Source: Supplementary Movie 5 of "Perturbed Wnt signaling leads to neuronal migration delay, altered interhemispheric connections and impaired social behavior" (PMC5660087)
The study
The authors introduce plasmids into precursors of layer 2/3 callosal projection neurons of the rat somatosensory cortex by in utero electroporation at E18, and ask what canonical Wnt signalling does in these cells during development. dnTCF4 is a dominant-negative transcription factor that represses canonical Wnt target genes; it is switched on with doxycycline from E21.

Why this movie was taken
To follow growing axons of control and dnTCF4 electroporated neurons in acute coronal slices (300 µm thick; axon imaging was done at P1 and P3). Confocal time-lapse, one image per 10 min, shown in white; the constructs carry GFP. Two sequences follow each other: descending axons (two panels side by side, probably control left and dnTCF4 right, not labelled in the frame seen), then horizontally growing axons (control top, dnTCF4 bottom). Green arrowhead: starting point; red arrowhead: follows a growing axon. A bar chart of speed (µm/h) stands at the right. The clock reads h:min, up to 14:00, and probably restarts for the second sequence. Scale bar 20 µm in the second sequence.

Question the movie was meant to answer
How do axons of control and dnTCF4 neurons grow, and at what speed, during descent and horizontal growth?

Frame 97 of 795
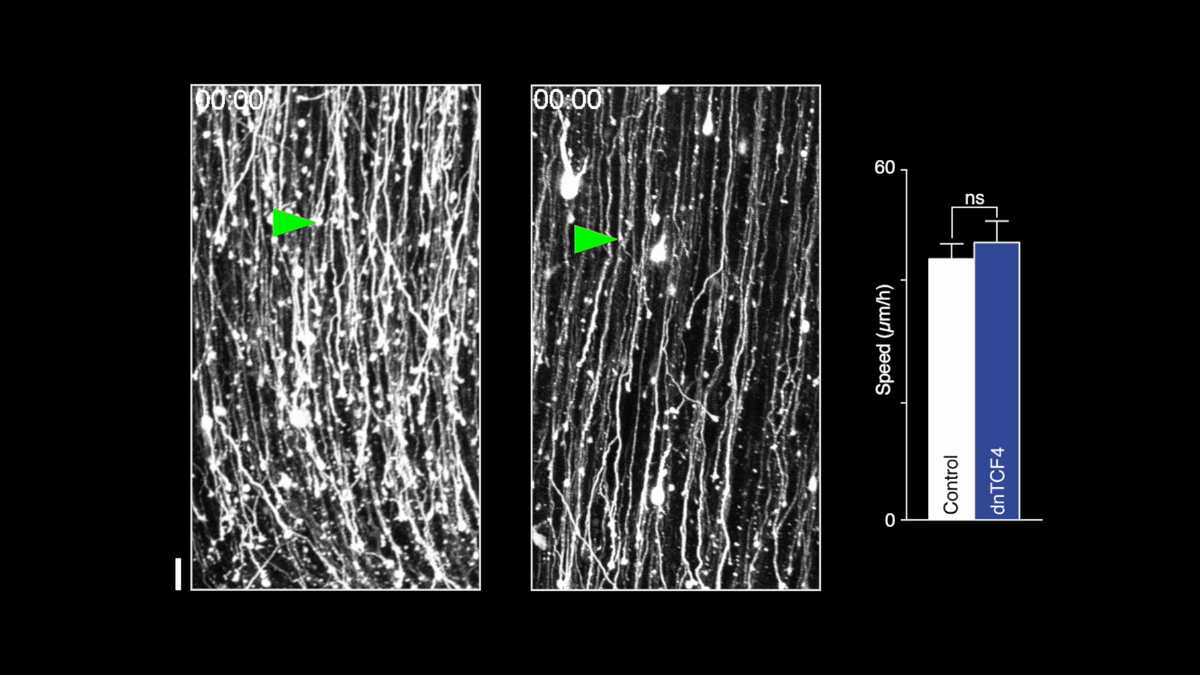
Layer 2/3 callosal neurons are building their long-range output here. Normally each neuron migrates toward the pial surface while its axon trails down toward the white matter, then turns to grow horizontally toward the midline and the opposite hemisphere. A growth cone at the tip drives each advance, as actin explores, microtubules follow, and transported membrane lengthens the shaft. Canonical Wnt signalling could influence this through β-catenin/TCF transcription. dnTCF4 represses those target genes, so the test is whether axons need that programme to extend, and whether the need differs between descent and horizontal growth.

At 00:00 the descending tract is already well populated in both slices: GFP-filled axons run roughly parallel, many closely apposed, as expected if they follow earlier axons or radial scaffolds. Some end in small swellings that are probably growth cones, though other bright dots may be varicosities or fragments of cut axons. A few somata lie among the axons, one with a thick process, possibly neurons still migrating. The presumed control slice holds more labelled axons, which may simply reflect electroporation efficiency. So dnTCF4 neurons, probably the right panel, have made descending axons. The authors' chart gives about 45 and 47 µm/h, not significantly different; this still frame cannot show speed.

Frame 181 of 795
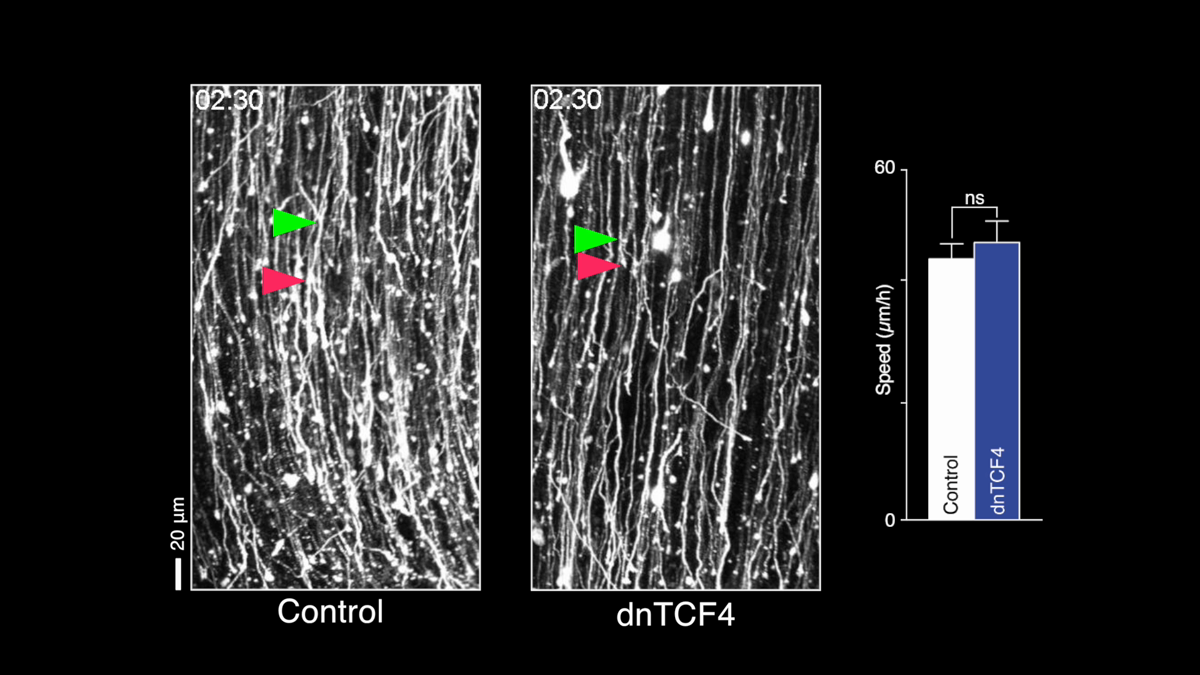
Axons in both groups are extending toward the white matter, so dnTCF4 neurons can still run growth cone advance during descent. The labels now confirm which slice is which. By the authors' markers, the followed control axon advanced about 37 µm in 2.5 h and the dnTCF4 axon about 17 µm, roughly 15 and 7 µm/h. Both lie well below the plotted means, so these are slow stretches. Growth cones elsewhere often alternate between pausing and surging, and one axon per group cannot reveal a dnTCF4 effect; crowding also makes the control tip hard to verify.

The dnTCF4 slice gives clearer evidence of elongation: an axon crossing obliquely to the tract lengthens about 25 µm, and its tip moves on while the trailing shaft stays in place. It probably extends by polymerising microtubules and adding membrane near the growth cone. Several control axons and a soma fade between 01:30 and 02:30, more likely from slice or focal drift than from degeneration.

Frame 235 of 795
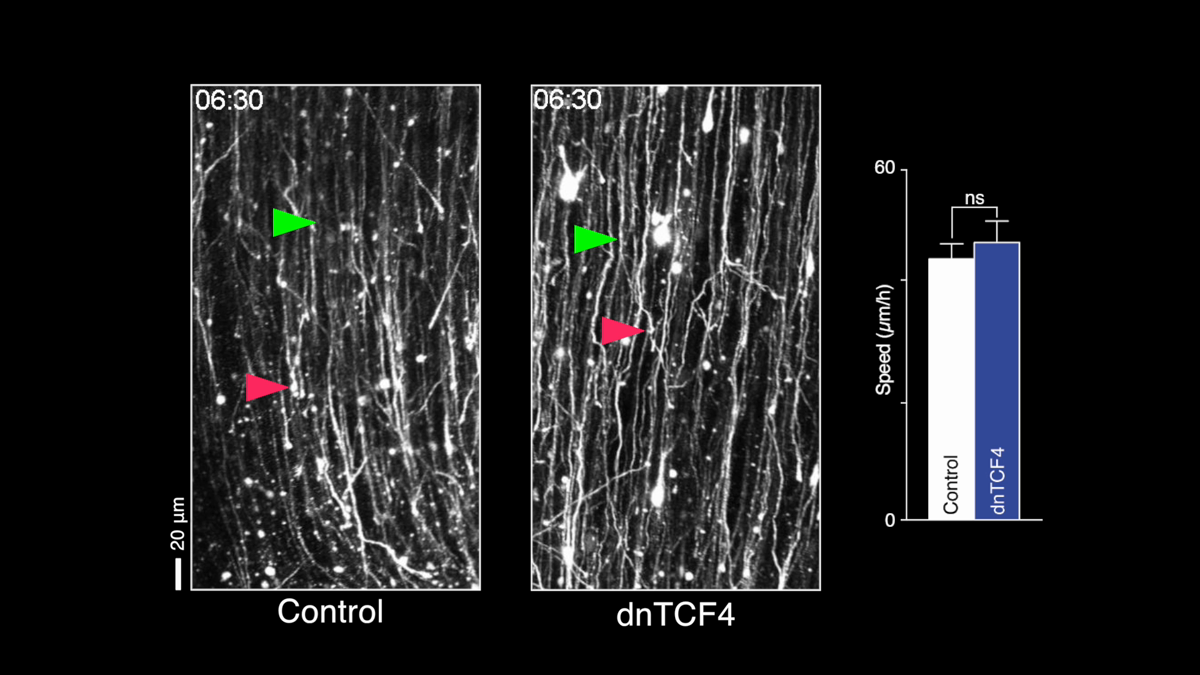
Both followed axons keep advancing toward the white matter, so dnTCF4 neurons sustain growth cone motility during descent. By the markers, the control axon gains about 69 µm in 4 h (17 µm/h) and the dnTCF4 axon about 44 µm (11 µm/h), both still well below the plotted means. After 6.5 h my "slow stretches" reading weakens: these may simply be slow axons, or the speed measure may differ. A swollen control tip with a trailing shaft, clearest around 04:40, fits a growth cone whose shaft lengthens behind it.

A large dnTCF4 soma is meanwhile losing its thick process. This process points away from the direction of axon growth, presumably toward the pia, so it is probably the leading process of a migrating neuron. It reaches more than 30 µm beyond the soma at 03:40, thins from its far end, and is a stump of about 17 µm by 06:30, while nearby axons stay in focus. Other recordings in this study show leading processes shortening in dnTCF4 neurons; here one cell cannot separate that effect from normal remodelling or tilt out of focus. The soma hardly moves, so axon growth nearby does not need cell body movement.

The oblique dnTCF4 axon extends further until about 04:00, then dims along its whole length in place, as expected from focus loss rather than retraction. Control axons also dim broadly while thin shafts stay continuous.

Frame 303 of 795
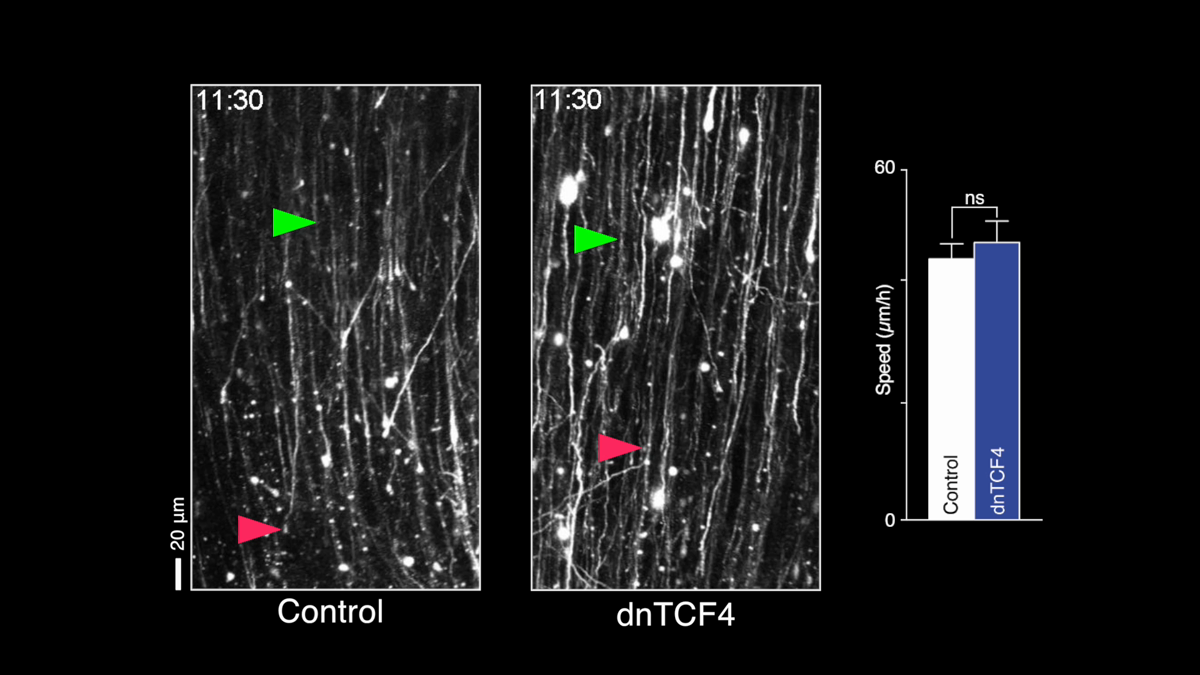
Control and dnTCF4 axons both still elongate toward the white matter, so repressing TCF targets has not stopped growth cone advance even after 11.5 h. By the markers, the control axon gains about 92 µm in 5 h (18 µm/h), slowing in the last 50 minutes, and the dnTCF4 axon about 76 µm (15 µm/h). The gap has narrowed, which suggests the earlier difference was variation between individual axons. Both remain far below the plotted means, so that mismatch is still unexplained.

A second control axon gives the clearest view of the mechanism: its swollen tip advances obliquely by about 70 µm, while the new shaft lies along the path the tip took. Growth is therefore at the tip, probably as microtubules and membrane fill in behind the growth cone.

The large dnTCF4 soma that was losing its thick process keeps only a faint remnant at 08:10 and none by 09:20, leaving a rounded body with a short side branch. A neighbouring dnTCF4 soma keeps its tapered process, so the loss is not shared by all these cells. The first cell may have stopped migrating and be remodelling, or be losing a leading process because of dnTCF4. The somata still hold position. A bright branched control process has faded out; loss of focus or retraction could explain it.

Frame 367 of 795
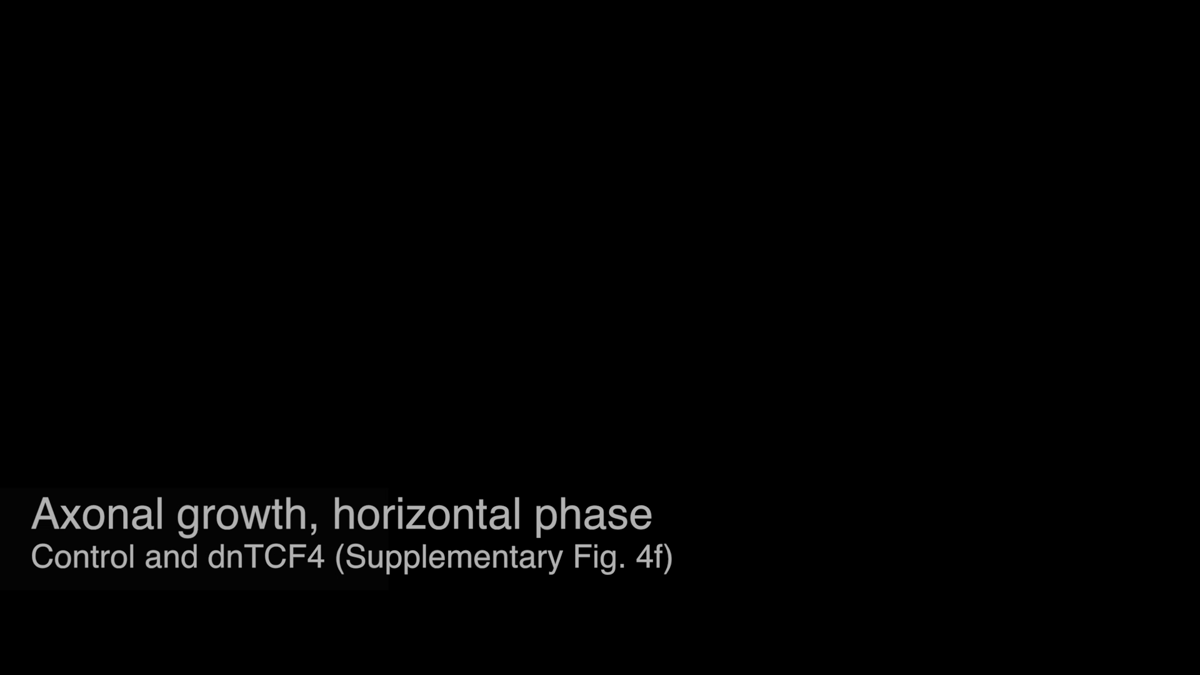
The axons show no new growth here: the descent recording ends at 11:30, its last image is held, and the movie moves to the horizontal phase. Over the whole descent the followed control axon advanced about 200 µm and the dnTCF4 axon about 135 µm, roughly 17 and 12 µm/h. Both growth cones therefore kept working for hours while TCF targets were presumably repressed in the dnTCF4 neuron. With one axon each, that gap fits ordinary variation between axons, and the authors' pooled speeds do not differ significantly.

The next phase asks whether the axons depend on TCF targets in a different setting. In callosal development generally, axons that reach the white matter turn toward the midline and meet other substrates, neighbouring axons and guidance cues. Growth cones could need a transcriptional programme there that descent does not require, or the same machinery could serve both. The descent data cannot decide between these.

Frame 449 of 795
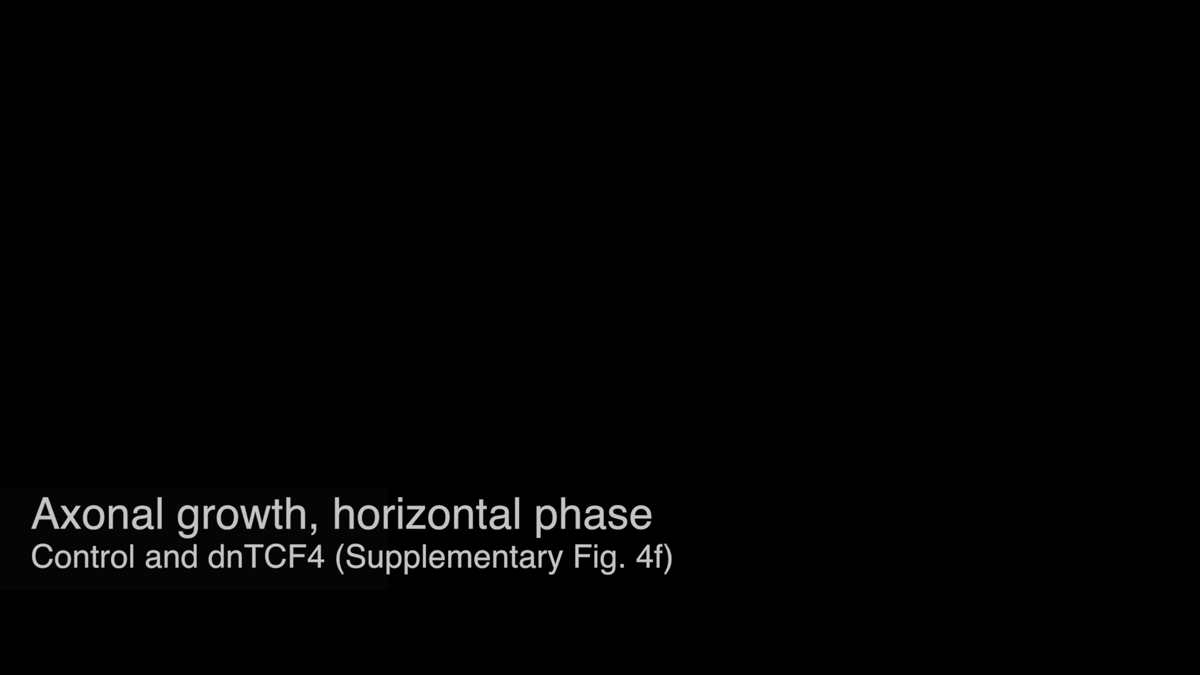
No axon is in view during this interval, so it says nothing about whether neurons grew, paused or retracted; the movie only introduces the horizontal phase of control and dnTCF4 axons.

One point matters for reading what follows. The horizontal axons are probably not the later stages of the ones followed during descent, but other axons at a later point of their route. If they were imaged on a later day after doxycycline at E21, dnTCF4 would have had longer to repress TCF targets, and long-lived proteins made earlier would have had more time to run down. Similar control and dnTCF4 speeds would then be stronger evidence that the growth cone's motor machinery does not need this transcription. Slower dnTCF4 axons could reflect either a need specific to this phase or simply longer repression.

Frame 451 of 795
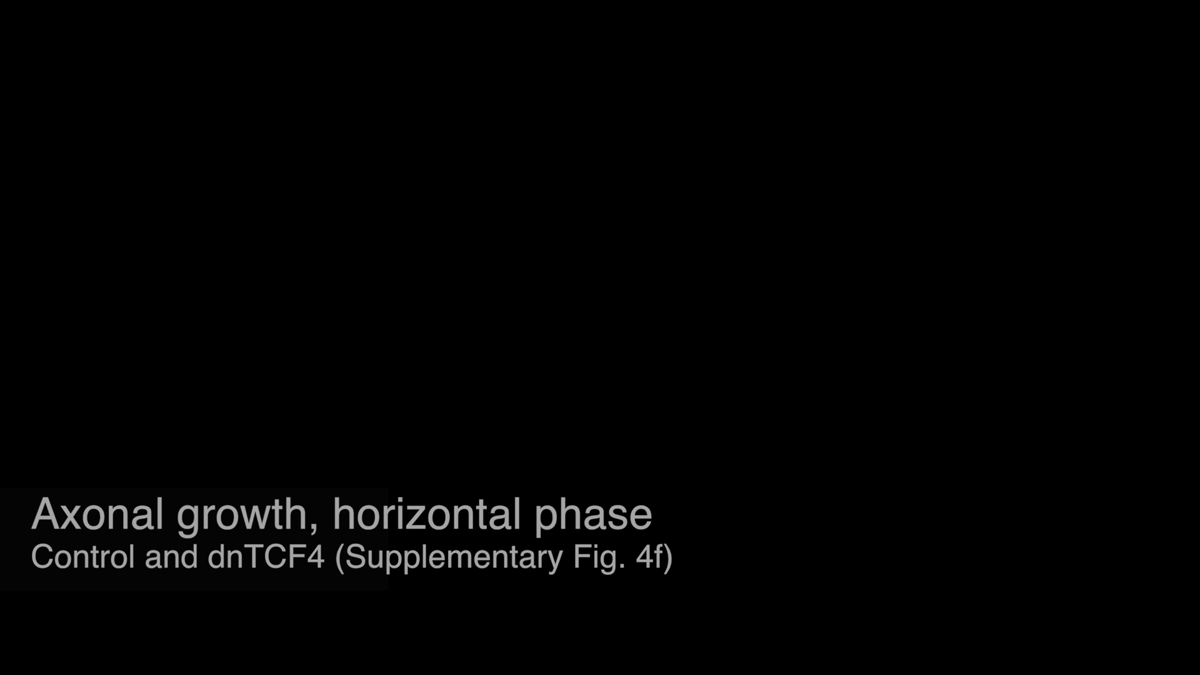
No neuron or axon is visible yet, so this interval adds no evidence about growth: only the introduction to the horizontal phase is fading, and the dnTCF4 question stands where the descent left it.

When the axons appear, the useful test will be whether each growth cone advances steadily or alternates between pauses and surges. If repressing TCF targets starved the axon of building material, such as tubulin or membrane components, dnTCF4 axons would probably extend more slowly throughout. If it instead altered how growth cones read guidance cues or neighbouring axons, they might stall, turn or retract while still moving at normal speed between pauses. A mean speed alone could hide that difference, so the tip's path matters as much as its rate.

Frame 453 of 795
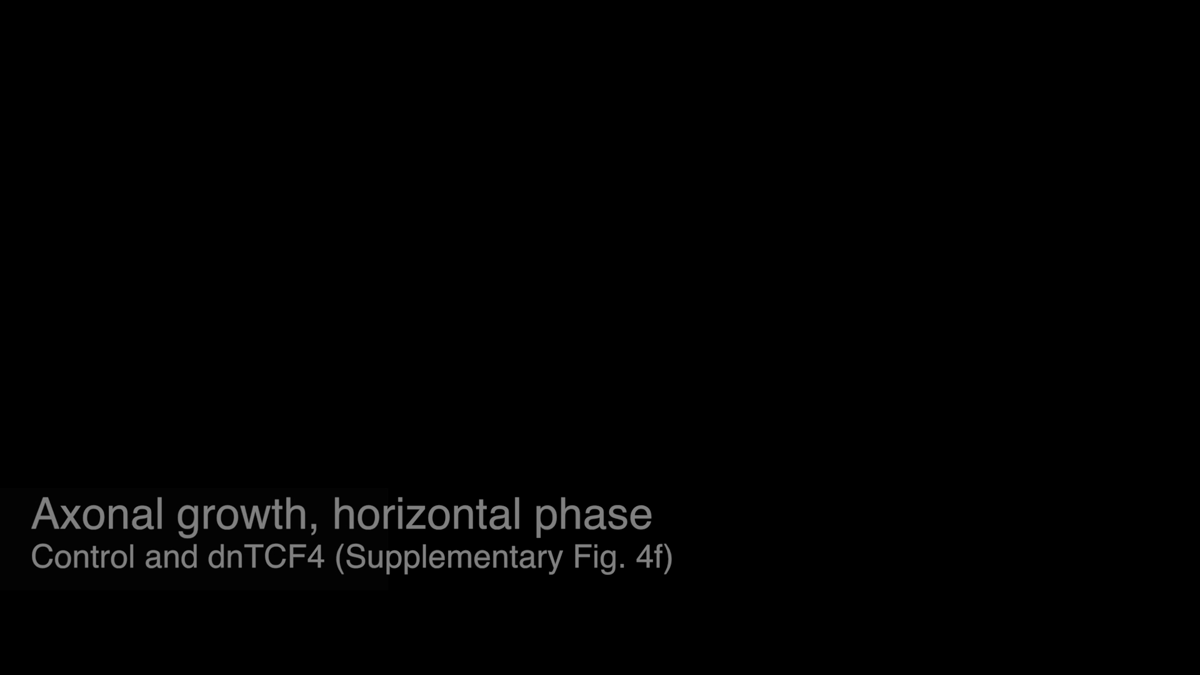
The neurons are still out of view, as the title introducing the horizontal phase fades further, so this interval shows nothing about whether control or dnTCF4 axons grow, pause or retract. What the descent established, that dnTCF4 axons can keep extending for hours, neither gains nor loses support here.

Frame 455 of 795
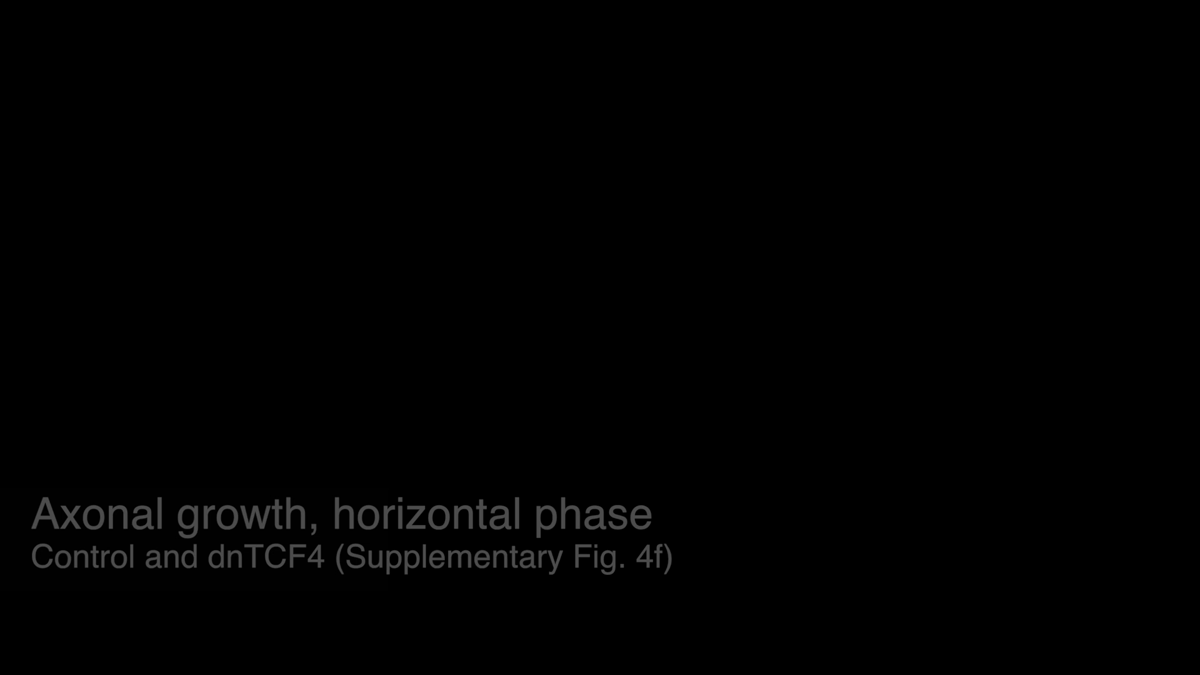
No axon or cell body is in view, because the title for the horizontal phase is still fading out, so the control and dnTCF4 neurons give no new evidence about growth, pausing or retraction. Whether horizontal growth depends on TCF target genes remains open until the axons themselves appear.

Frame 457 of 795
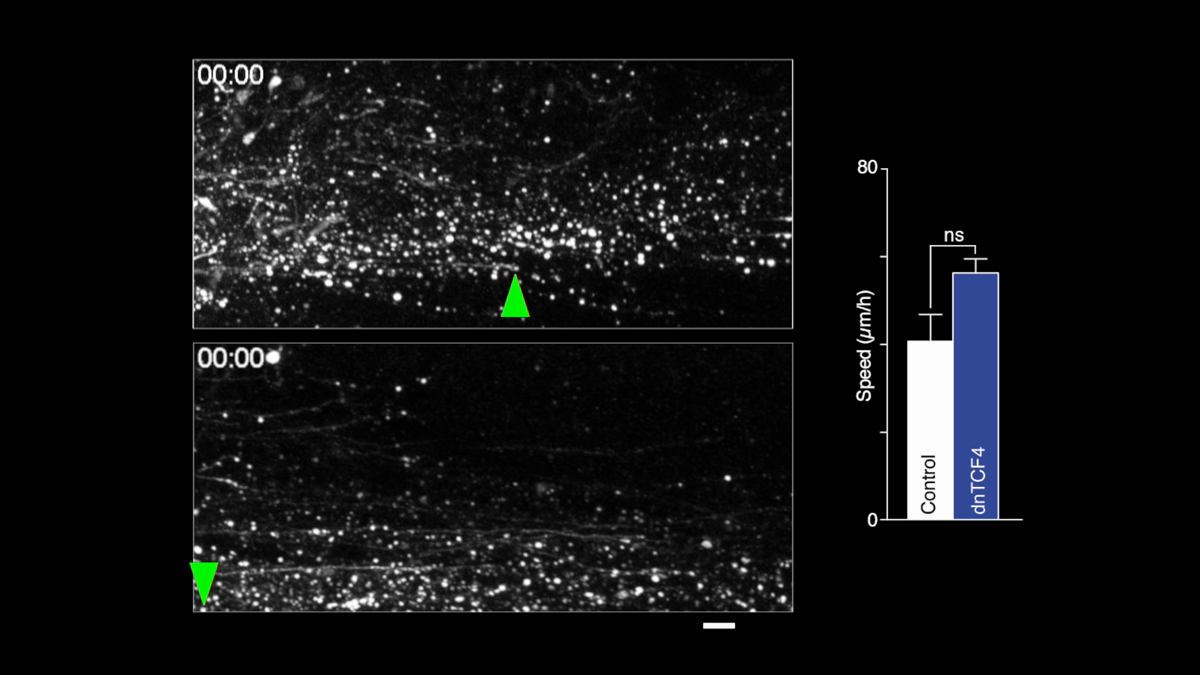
The axons now run horizontally, so both groups of callosal neurons have made the turn that follows descent and sent axons along the tract, presumably toward the midline. dnTCF4 neurons have therefore not been prevented from reaching this stage, although some axons may have turned before repression took full effect. The marked control axon is a thin shaft ending near its starting arrowhead. The dnTCF4 marker sits at the field's edge, close to long axons already crossing the slice, which could serve as a substrate for a follower.

Dense bright puncta fill the tract in both slices. They may be varicosities, growth cones, or beaded fragments of axons severed by slicing; their presence in control argues against a dnTCF4-specific cause.

The authors' chart gives about 41 µm/h for control and 56 µm/h for dnTCF4, not significantly different, so it offers no support for slower horizontal growth after repression. This opening image cannot itself show speed.

